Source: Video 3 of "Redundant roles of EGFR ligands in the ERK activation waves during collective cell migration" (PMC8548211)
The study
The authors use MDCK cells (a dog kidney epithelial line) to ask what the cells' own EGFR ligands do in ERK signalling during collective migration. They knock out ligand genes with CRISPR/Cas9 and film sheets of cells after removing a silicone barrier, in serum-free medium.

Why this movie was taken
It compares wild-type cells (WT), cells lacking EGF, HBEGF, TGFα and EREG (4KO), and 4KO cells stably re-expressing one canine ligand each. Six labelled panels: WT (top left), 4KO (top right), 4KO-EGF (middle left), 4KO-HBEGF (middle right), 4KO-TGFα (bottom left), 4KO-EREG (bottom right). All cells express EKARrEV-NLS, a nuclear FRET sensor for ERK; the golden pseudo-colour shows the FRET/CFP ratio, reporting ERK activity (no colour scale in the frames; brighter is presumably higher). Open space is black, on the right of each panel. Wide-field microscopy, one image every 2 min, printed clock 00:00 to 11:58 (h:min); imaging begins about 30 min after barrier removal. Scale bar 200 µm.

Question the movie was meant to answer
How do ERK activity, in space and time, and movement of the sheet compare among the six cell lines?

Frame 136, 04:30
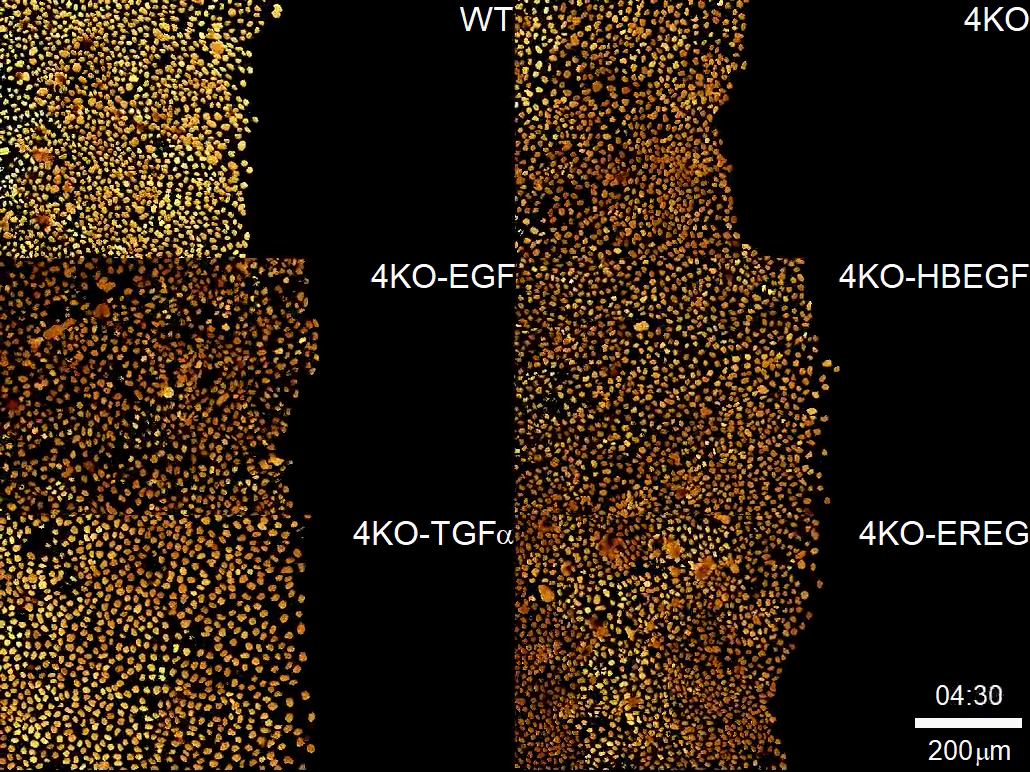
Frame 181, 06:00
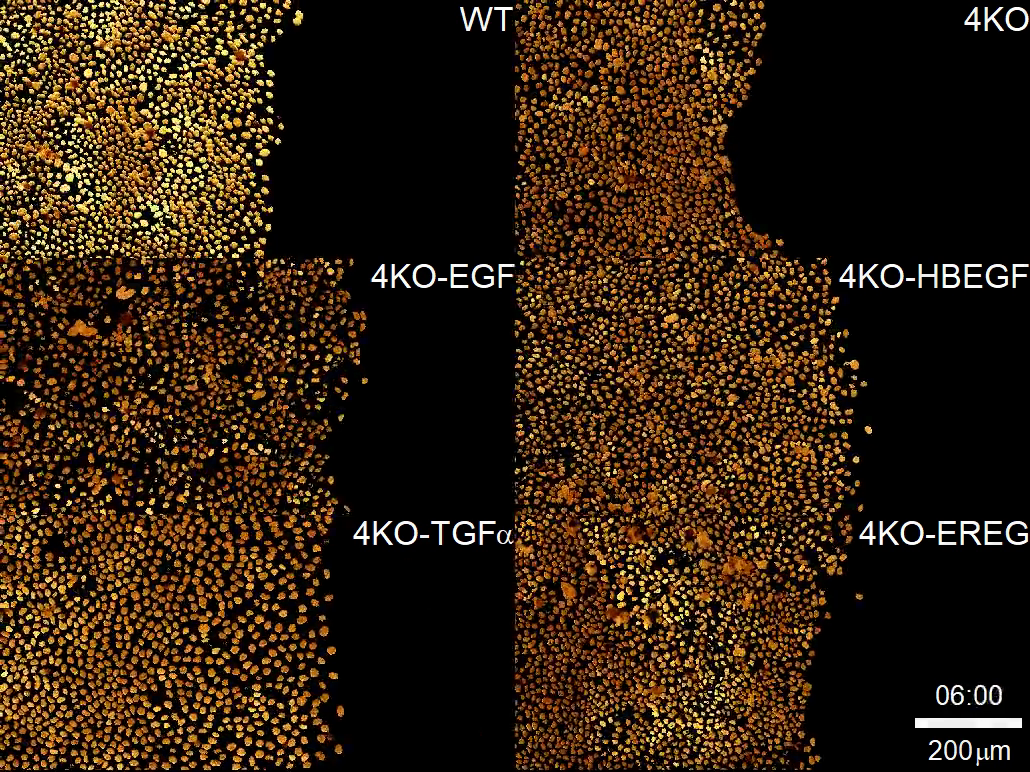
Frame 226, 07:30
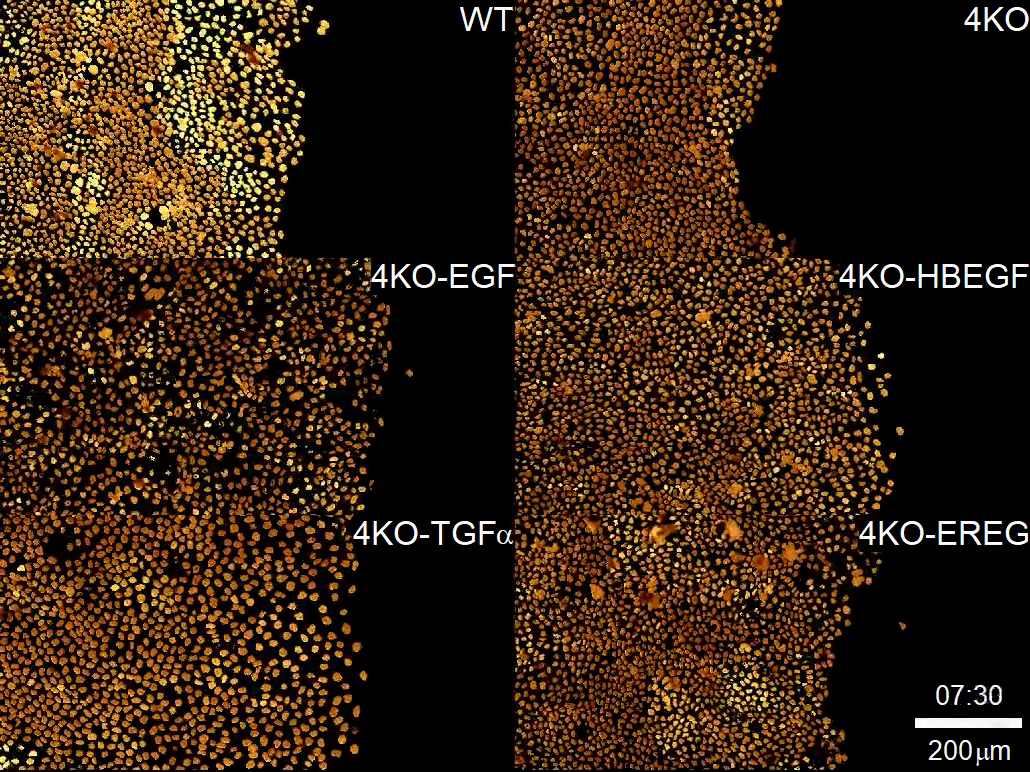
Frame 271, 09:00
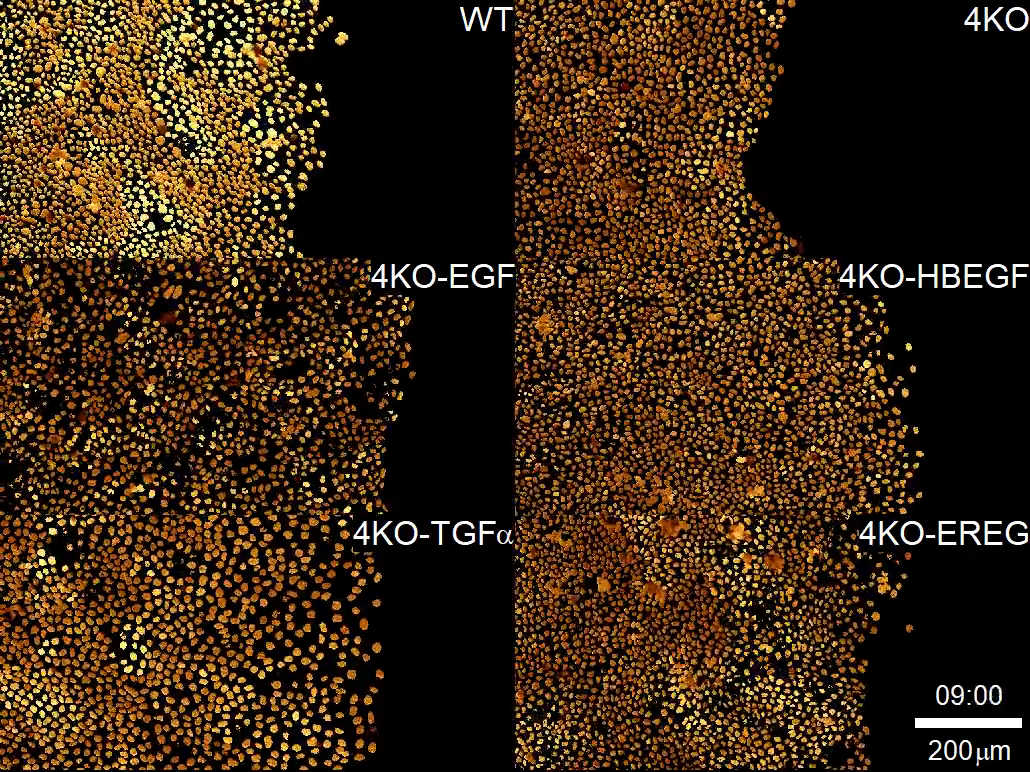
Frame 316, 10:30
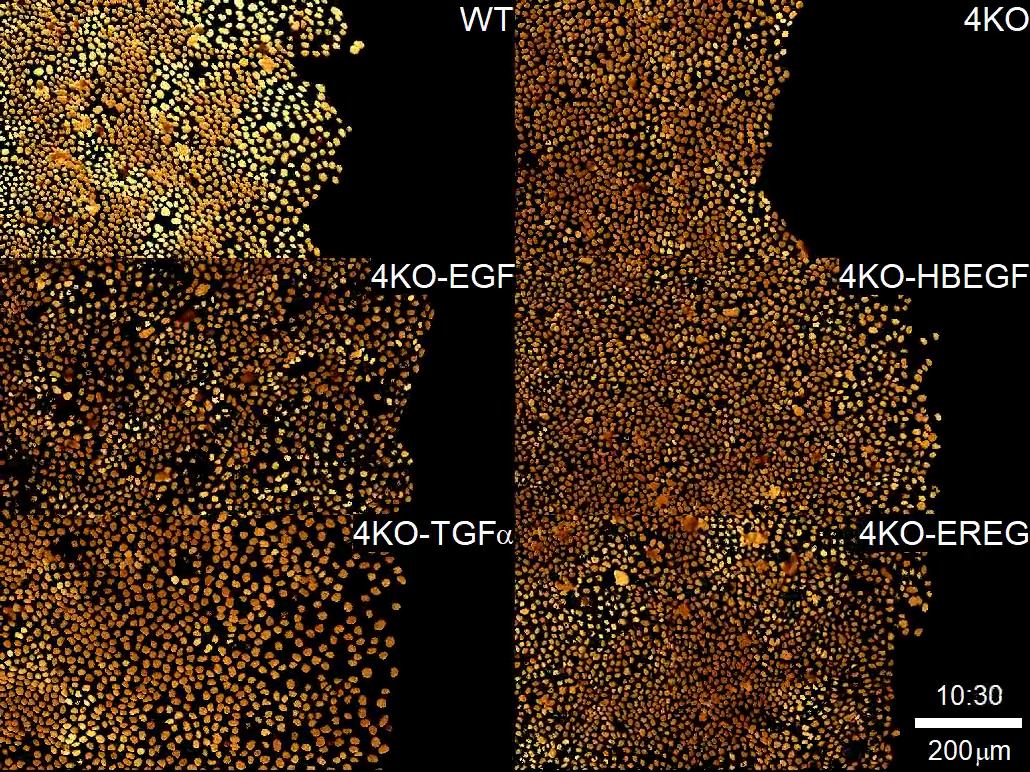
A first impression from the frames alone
EREG and WT sheets keep nearly the same firing interval despite very different ERK levels. EREG cells refire at a given depth about every 105 minutes over several rounds, and WT cells refire about every 100 minutes on a much higher baseline. If the ligand mix set the pace, one re-expressed ligand should not reproduce the WT interval. The shared interval suggests a cell-intrinsic recovery step, such as negative feedback decay, receptor resupply or ligand precursor replenishment. Which step is a guess.

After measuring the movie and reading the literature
Similar ERK pulse rhythm, twofold different wave speed
In the one film of kidney cells given back only epiregulin, ERK pulses recur about every 102 minutes, close to the 92-94 minutes of two normal sheets, although the signal is much lower and the waves travel roughly twice as fast; the cause is untested and other one-factor sheets do not clearly share this rhythm.

What cannot be tested comes first: only one field shows epiregulin-rescued cells, and nothing in these movies changes ligand dose, receptor recycling, phosphatases or mechanics. The mechanism stays open.

In these sheets a follower cell switches ERK on, recovers, and is recruited again by the next wave. The first reader claimed that epiregulin-only and wild-type cells wait nearly equally long. The pixels support this, with a correction. At the back of the sheet epiregulin cells peak every 104-106 min over four rounds; wild type recurs at 90-100 min at fixed positions, less regularly. Cells move toward oncoming waves, so I followed nuclei. Pooled recurrence is 102 min with epiregulin (768 tracks), 92 min in wild type (580) and 94 min in a second wild-type field (375). The difference is 12 min (CI 6-18) against the first and 8 min (-2 to 16) against the second. "Within about 10%" holds; "the same" does not.

The rhythm is loose. Single intervals vary widely, their medians match those of lines without waves, and one per-nucleus estimate reverses the order (106 versus 102 min). Epiregulin coherence also falls late in the movie. The pooled rhythm is still not noise: HBEGF and 4KO lack a comparable peak, and injected waves of 100-160 min were recovered, although 70 min was doubled.

A second measurement makes the match more interesting. The delay over 140 µm is 28 min with epiregulin but 56 and 48 min in the wild-type fields, so waves travel roughly twice as fast while the waiting time barely changes. This is one epiregulin field, and I computed no error on speed.

A cell-intrinsic clock is compatible with this but not shown. DKO, dHBEGF and dEGF read 80-90 min, the last two with wide intervals. Against it, only one of three wave-restoring one-ligand lines lands near wild type: TGFα recurs near 120 min and EGF has no stable rhythm; dTGFα reads 128 min. I give a shared recovery time about 45%, edge pacing 25%, coincidence 25%.

The paper already plots similar wave counts, about 5 and 4.3 in three hours over three experiments (Fig 4F), and pulse duration among knockouts (Fig 2F). It gives no per-cell interval and no speed for rescued lines. Pulses 8-20 times a day are known in another kidney line. Two relevant papers recalled from memory were not found. This is a modest new case of a known kind; the separable speed is what deserves replication.

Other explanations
(1) Margin or leaders pace the sheet and followers only relay: about 25%. For: waves run front to back in both lines. Against: EREG bands are strong far from the margin, but the true back of the sheet is outside the panel. Untested. 
(2) Coincidence: ligand identity or dose does change recurrence and EREG happens to land near WT: about 25%. For: TGFα about 120 min, EGF unstable, one field per rescued line, ligand expression not seen. Against: several knockouts at 80-90 min. 
(3) Frame of reference: moving cells meet oncoming waves sooner; about 8% in both lines from measured speeds, so it does not create the match. 
(4) Noise or detection floor: about 3%. It explains raw interval medians, which HBEGF and 4KO share, but not the pooled autocorrelation. 
(5) Clipping, bleaching or shared illumination: about 2%.

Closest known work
Nearest opened: PMC8548211 (source). Same lines, and similar WT and EREG wave rate in Fig 4F. Left as new: per-nucleus recurrence time, and wave speed in the rescued line. 
PMC6387119 (opened at keyword passages, review): MCF10A pulse spacing shortens with EGF dose; NRK-52E pulses 8-20 per day (about 72-180 min, my arithmetic), set by density and propagated by ADAM-cleaved ligands. WT and EREG fall inside this range, so an interval near 100 min is not new; no ligand comparison in migrating MDCK seen. 
PMC7892579 (opened at keyword passages): mechanochemical model; no measured interval in them. 
PMC12377714, PMC9499537, PMC4670727, PMC7498266: search abstracts only. 
Leads from memory, not found and not read: Boocock 2021 (period and wavelength from intrinsic mechanochemical times) and a later Matsuda-laboratory study of low-affinity EGFR ligands as long-range transmitters, which may already report the EREG wave speed.

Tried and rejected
Raw peak-to-peak intervals per nucleus: not diagnostic, since lines without waves give the same median. Per-nucleus autocorrelation peaks: order of WT and EREG reversed (106 versus 102 min), likely harmonics. Margin-frame kymographs: WT shortens to 72-94 min. TKO as native EREG-only test: too incoherent. Halves of the movie: the gap widens from 8 to 20 min. The 70 min injection failed by harmonic doubling. All ten searches used; none returned a ligand-by-ligand interval. First tracking run timed out, rerun in checks. Paper text and Fig 4 were opened before the pixel measurements, contrary to the requested order; no analysis setting was taken from them.

